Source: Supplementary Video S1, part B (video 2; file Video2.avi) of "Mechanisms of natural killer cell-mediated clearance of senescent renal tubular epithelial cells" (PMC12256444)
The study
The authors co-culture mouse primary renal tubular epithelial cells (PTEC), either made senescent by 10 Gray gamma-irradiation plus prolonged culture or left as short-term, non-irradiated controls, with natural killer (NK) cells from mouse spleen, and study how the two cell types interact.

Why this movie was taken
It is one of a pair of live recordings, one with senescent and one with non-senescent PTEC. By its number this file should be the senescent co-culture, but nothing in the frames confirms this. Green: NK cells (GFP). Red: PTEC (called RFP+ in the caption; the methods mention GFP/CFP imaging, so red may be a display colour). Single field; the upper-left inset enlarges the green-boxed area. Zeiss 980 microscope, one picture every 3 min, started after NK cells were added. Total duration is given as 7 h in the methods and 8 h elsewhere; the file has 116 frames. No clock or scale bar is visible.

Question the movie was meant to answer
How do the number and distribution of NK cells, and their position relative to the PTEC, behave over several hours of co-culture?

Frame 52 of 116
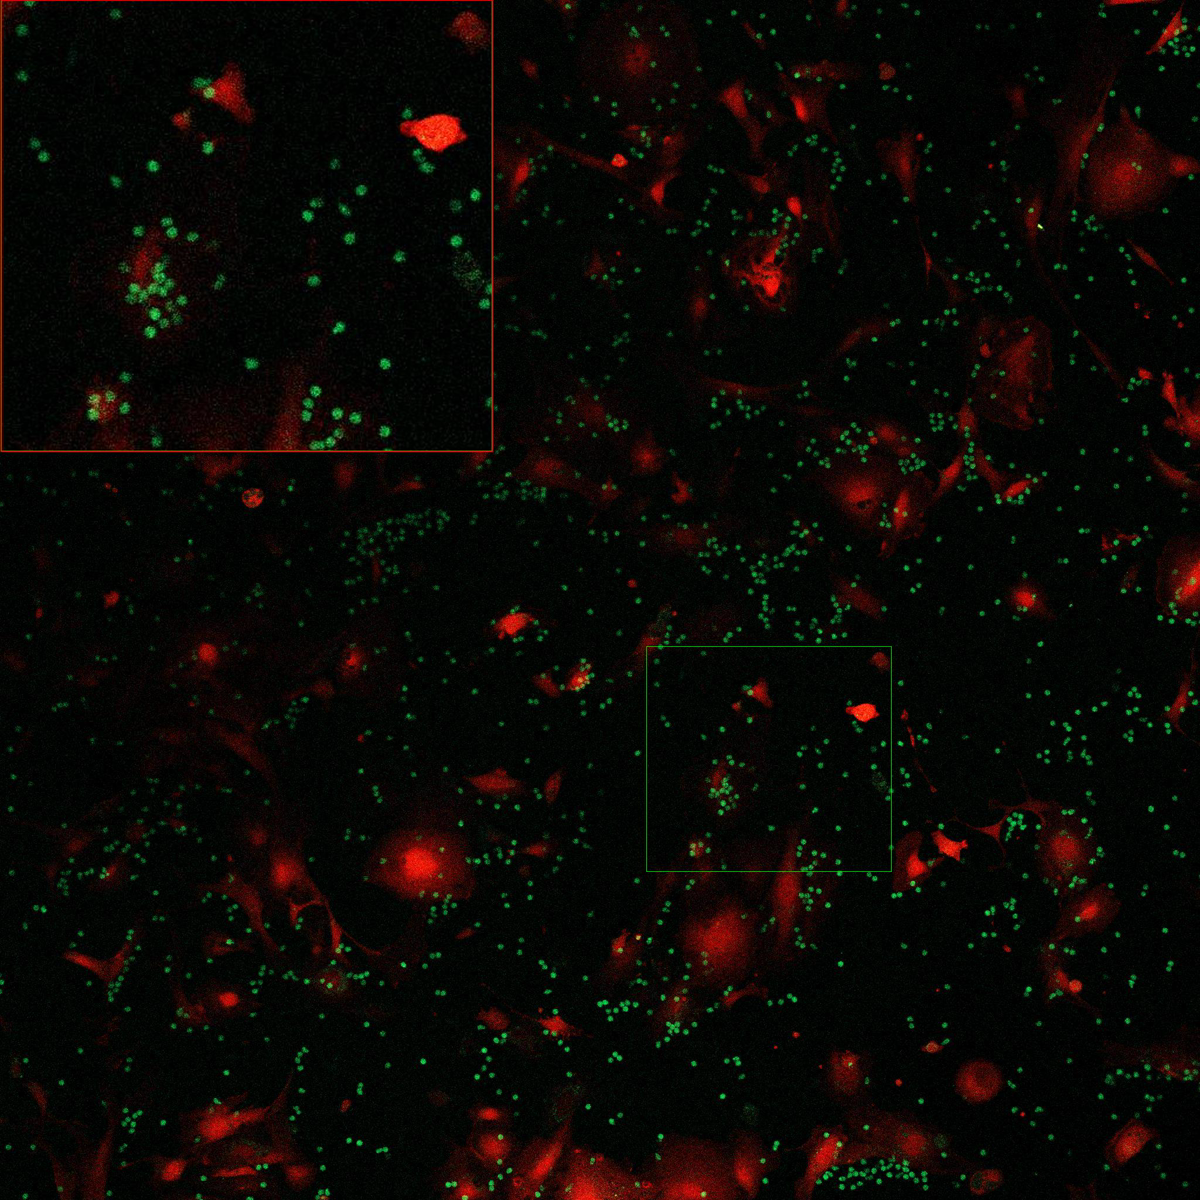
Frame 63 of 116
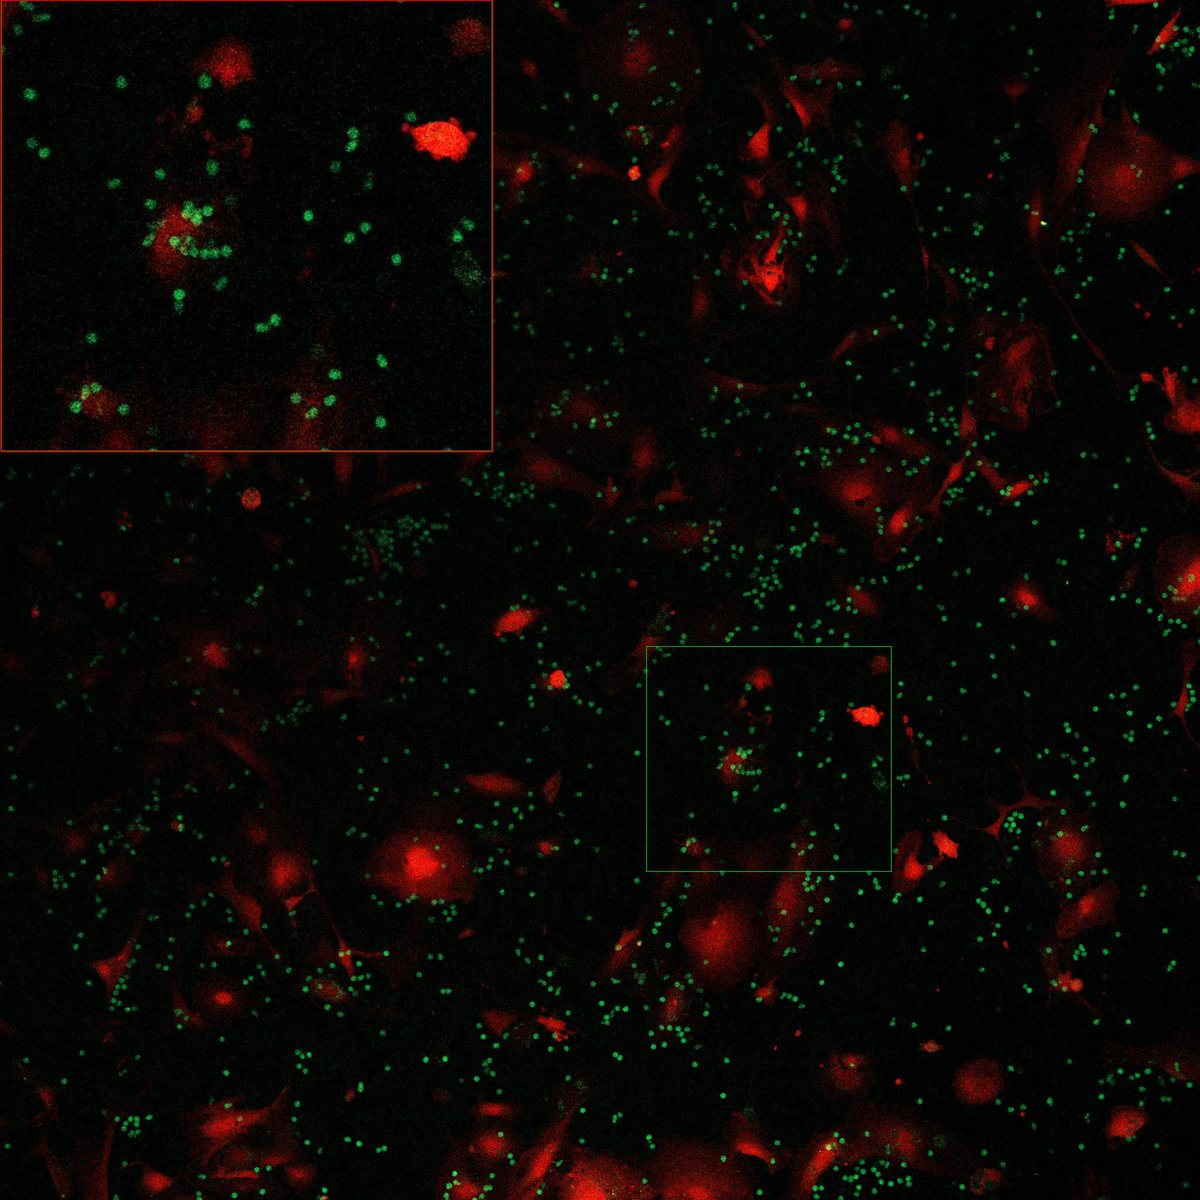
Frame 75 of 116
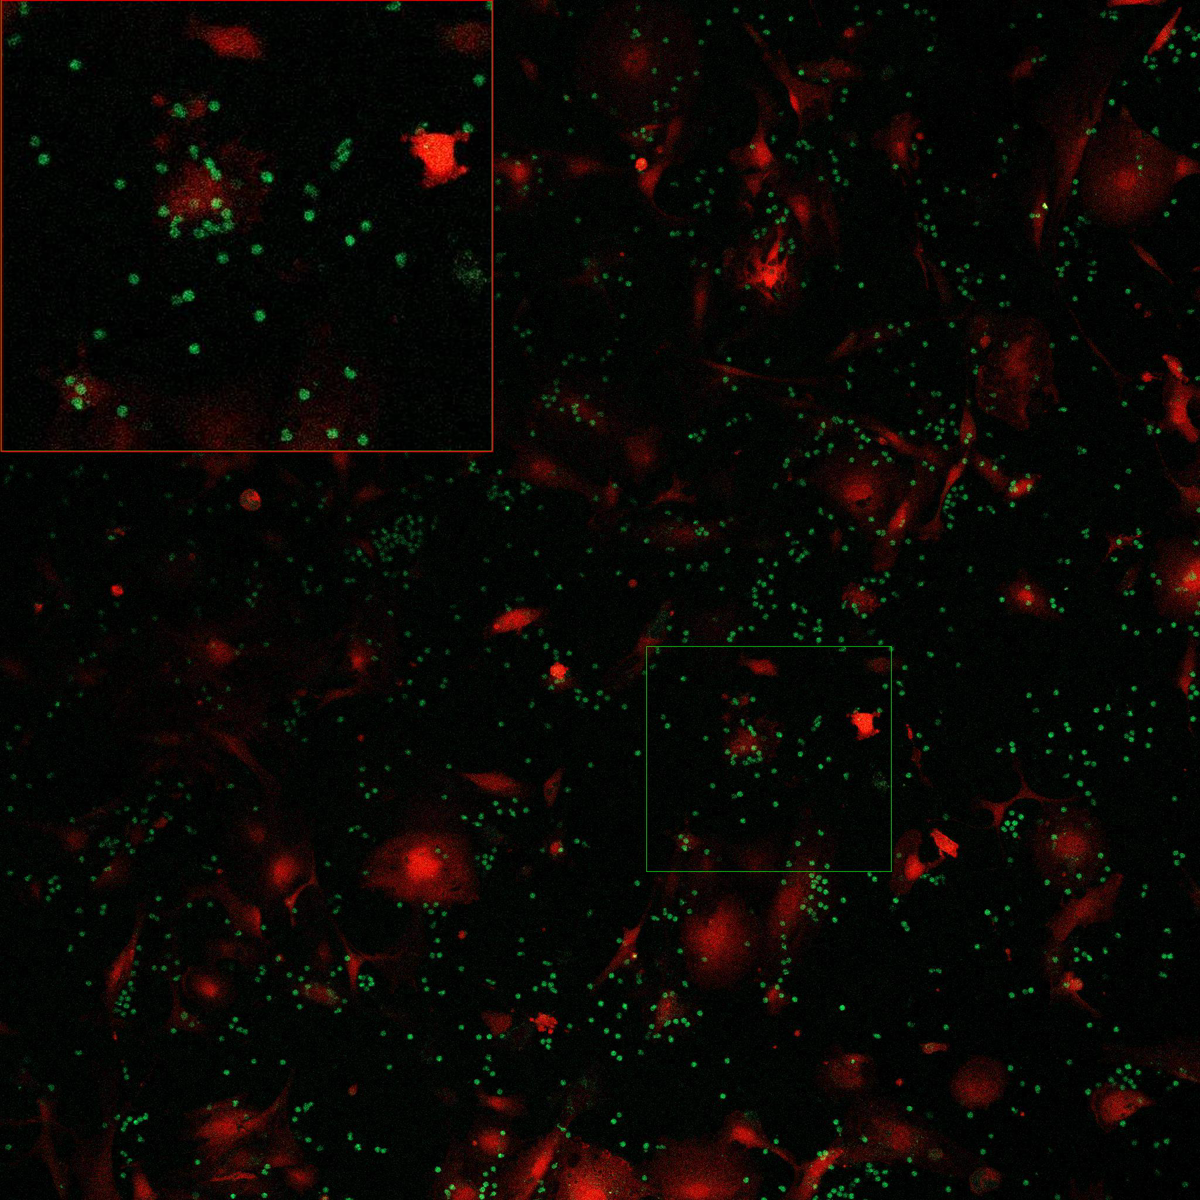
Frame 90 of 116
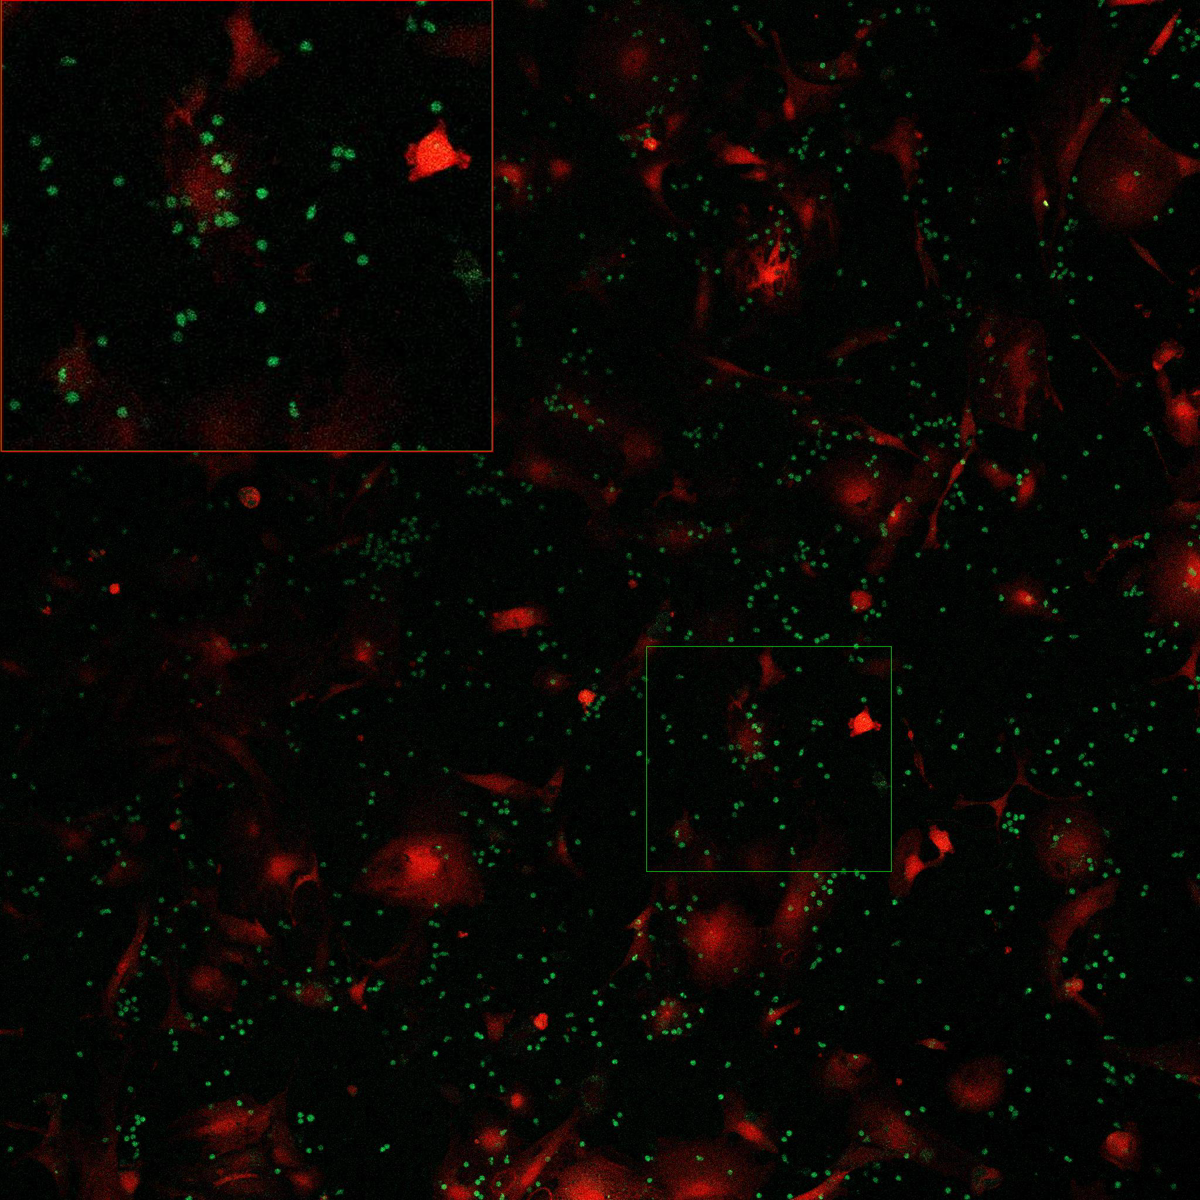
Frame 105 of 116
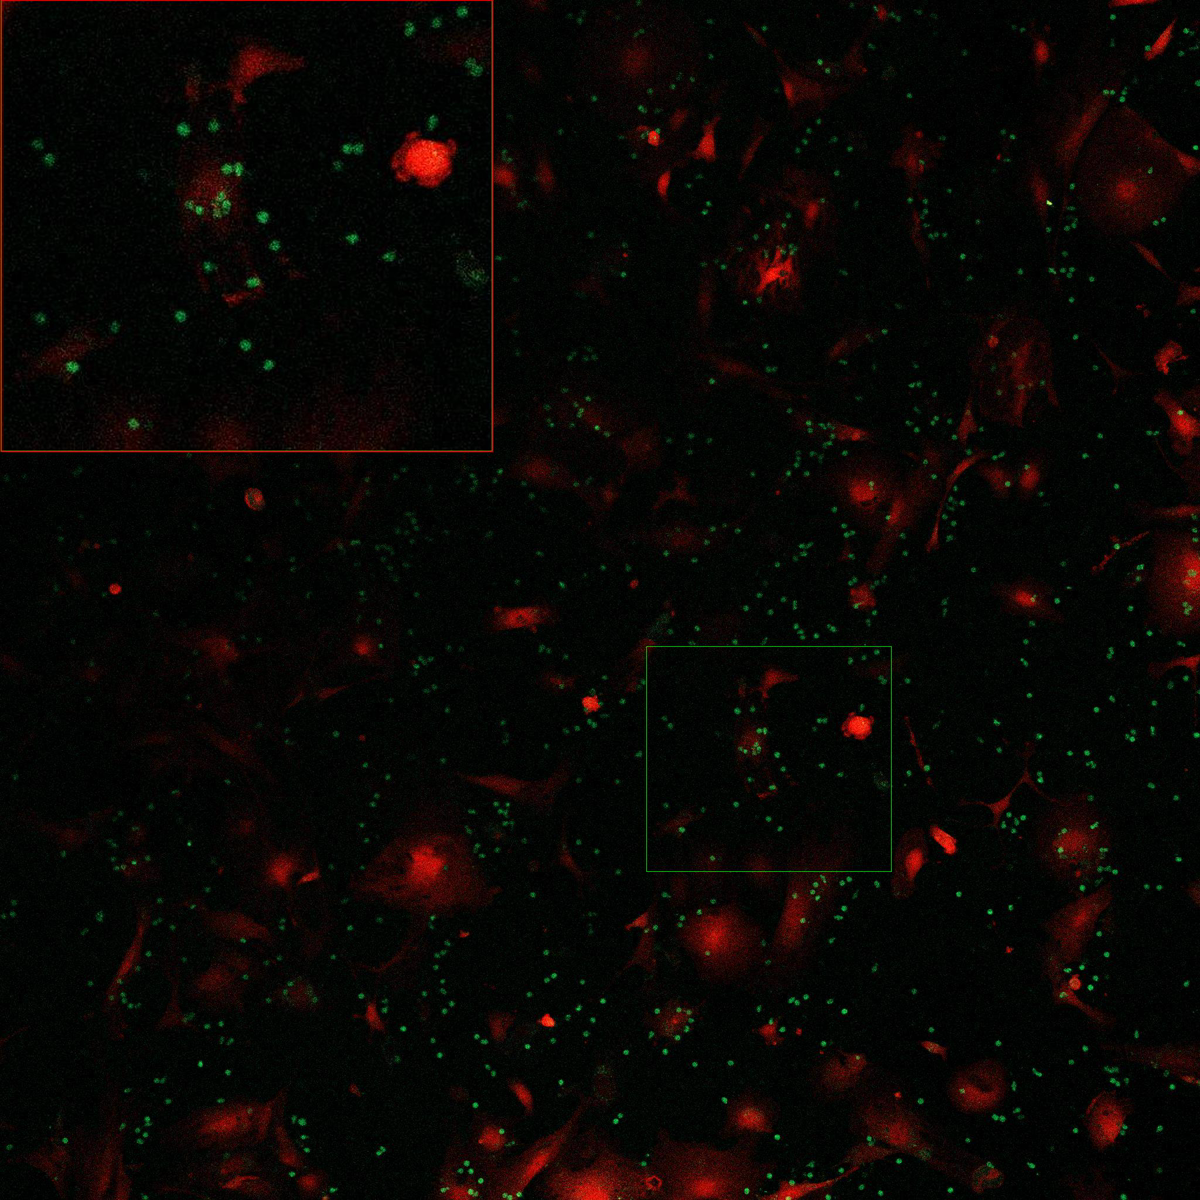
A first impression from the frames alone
Fast one-way collapse of two PTEC after NK contact, unlike the reversible contractions. Seen: one faint, spread PTEC with NK cells already along its edge draws in within about 15 min (frames 47-52) to a small bright lobed body that keeps NK cells. A second becomes ragged, lobed and condensed. Neither re-spreads by frame 116, whereas several other PTEC contract and recover. Established: cytotoxic lymphocytes can make targets round and bleb within minutes to tens of minutes. Inference: these are the best candidates for NK-triggered death here, but RFP is retained and no death reporter is present.

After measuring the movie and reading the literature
One kidney cell collapses under clustered immune cells
In a film of kidney tubule cells with natural killer cells, one of four kidney cells that drew in under a dense cluster of killer cells became a compact ball and never spread again, while two recovered, so killing is plausible for that one cell but not shown.

The first reader proposed that two tubular cells collapse quickly and for good after natural killer (NK) contact. One of the two fits. The decisive tests (a death marker, tubular cells filmed alone, perforin-deficient NK cells filmed) cannot be run on these files, and the test that could be run, whether NK contact predicts collapse, came out against the claim.

Cell A, left of the boxed area, is a faint spread cell with NK cells along its edge. Between about frames 46 and 52 it draws in to a small bright lobed body carrying NK cells. Its half-max area halves and its peak red rises from 68 to 181, while total red is kept. That takes some 15-20 minutes at the stated interval. It does not re-spread over the remaining 64 frames and finally looks broken up. Neighbours do not change with it, so focus or display scaling is unlikely.

The second cell depends on which was meant. The nearer one below, B1, rounds up but re-spreads from about frame 79. A lower one, B2, becomes ragged, sheds fragments, condenses and loses about a third of its red. That fits death, but takes about two hours, with only modest NK contact.

Did NK cells cause these events? NK cells had touched A since the start, with hardly any rise beforehand (6.2 to 6.75) and more during collapse (7.75). Of four cells drawing in under dense NK clusters, only A became compact for good; C and the boxed cell re-spread, and a large stellate cell stayed partly drawn in. A cell with few NK cells near it, track 19, also condensed, and cell D is compact and active throughout. Neither contact nor compactness identifies death. The field-wide test is weak for rare deaths, since by eye several flagged events were not collapses.

The companion film is no real control: its cells are near-confluent and most NK cells vanish early.

The paper shows this recording only as NK cells at two times (Fig 1G) and infers perforin-dependent killing from endpoint counts. No single-cell collapse is described. Time-lapse NK clearance of senescent cells is already published in endometrial stroma (PMC5724991); reversible versus lethal damage is known for T cells (PMC8410835).

I judge A a possible NK kill (about 45%, inference), B2 a probable death of uncertain cause, and B1 a recovery. At most this is one new example of a known process.

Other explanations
1. Reversible contraction not yet recovered at the end (about 25% for A). For: C, B1 and track 85 contract and re-spread. Against: C began re-spreading within about 10 frames; A stays compact for 64 and looks broken up.
2. Death independent of NK cells, from irradiation, culture stress or phototoxicity (about 25% for A; leading rival for B2). For: B2's contact is modest; track 19 (x~1137, y~376) also condenses to a small body with about 2 NK cells near its edge, until its track ends at frame 62; compact bodies exist at frame 1; no excess of prior contact. Against: A's dense local cluster during collapse. Tubular cells alone were not filmed.
3. Compact lobed form as a living state. For: cell D is compact and spiky throughout with changing protrusions and few NK cells; track 109 alternates between elongated and compact. Against: A began spread; B2 lost signal and shed fragments.
4. Focus, bleaching or overlap artefact (<5%). A and neighbour N overlap at frames 56-80, which disturbs automated areas, but they are separate by eye before and after.

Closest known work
Nearest: PMC5724991 (opened at passages): uterine NK cells clear senescent decidual stromal cells, captured by time-lapse (one frame per 10 min); loss blocked by caspase and granzyme B inhibitors. Same process; different tissue and species. What is left as new here is only single-cell timing in mouse tubular cells, in 1 cell (A), with death unproven.
PMC12256444 (source, opened): same cultures, perforin-dependent loss at endpoint; no single-cell events.
PMC8410835 (opened at passages): CTL contacts cause reversible perforin damage, with death when hits come close together (damage half-life about 57 min). Model for mixed fates; differs in CTL, tumour targets and damage reporters.
PMC5814191 (opened at passages): perforin-competent CTL stayed attached for about 13 h on average before killing E7-expressing keratinocytes. Long contact before epithelial death; different effector and target.
PMC9166723 and PMC7793284 (titles and openings only): cooperation and multiple CTL contacts before death.

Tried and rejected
Fixed-threshold tracking of A, C, B1 and B2 jumped to neighbours after touching, and B1's and B2's seeds often sat on other objects; replaced by hand-placed markers with watershed. My first checks of the flagged tracks (most rows of) used swapped or wrong coordinates, and my first version of this report drew wrong conclusions from 19 and 20; a check repeats eight tracks at the right place. Reading 13 flagged tracks by eye: 3 end compact (A, B2, 19, the last lost at frame 62); 2 contract and recover or move on (85, 81); 1 is partly drawn in (61); 1 alternates in shape (109); 1 leaves under the inset (29); 1 is too late to follow (113); 4 are not clear collapses (21, 78, 87, 101). The detector missed C and B1, which were found by eye. Compact-body counts (21 at frame 1, 11 at 116) fall with bleaching and include spindles, so they are not a death count. Views 21 and 22 missed their intended cells; 22 was repeated as 29.

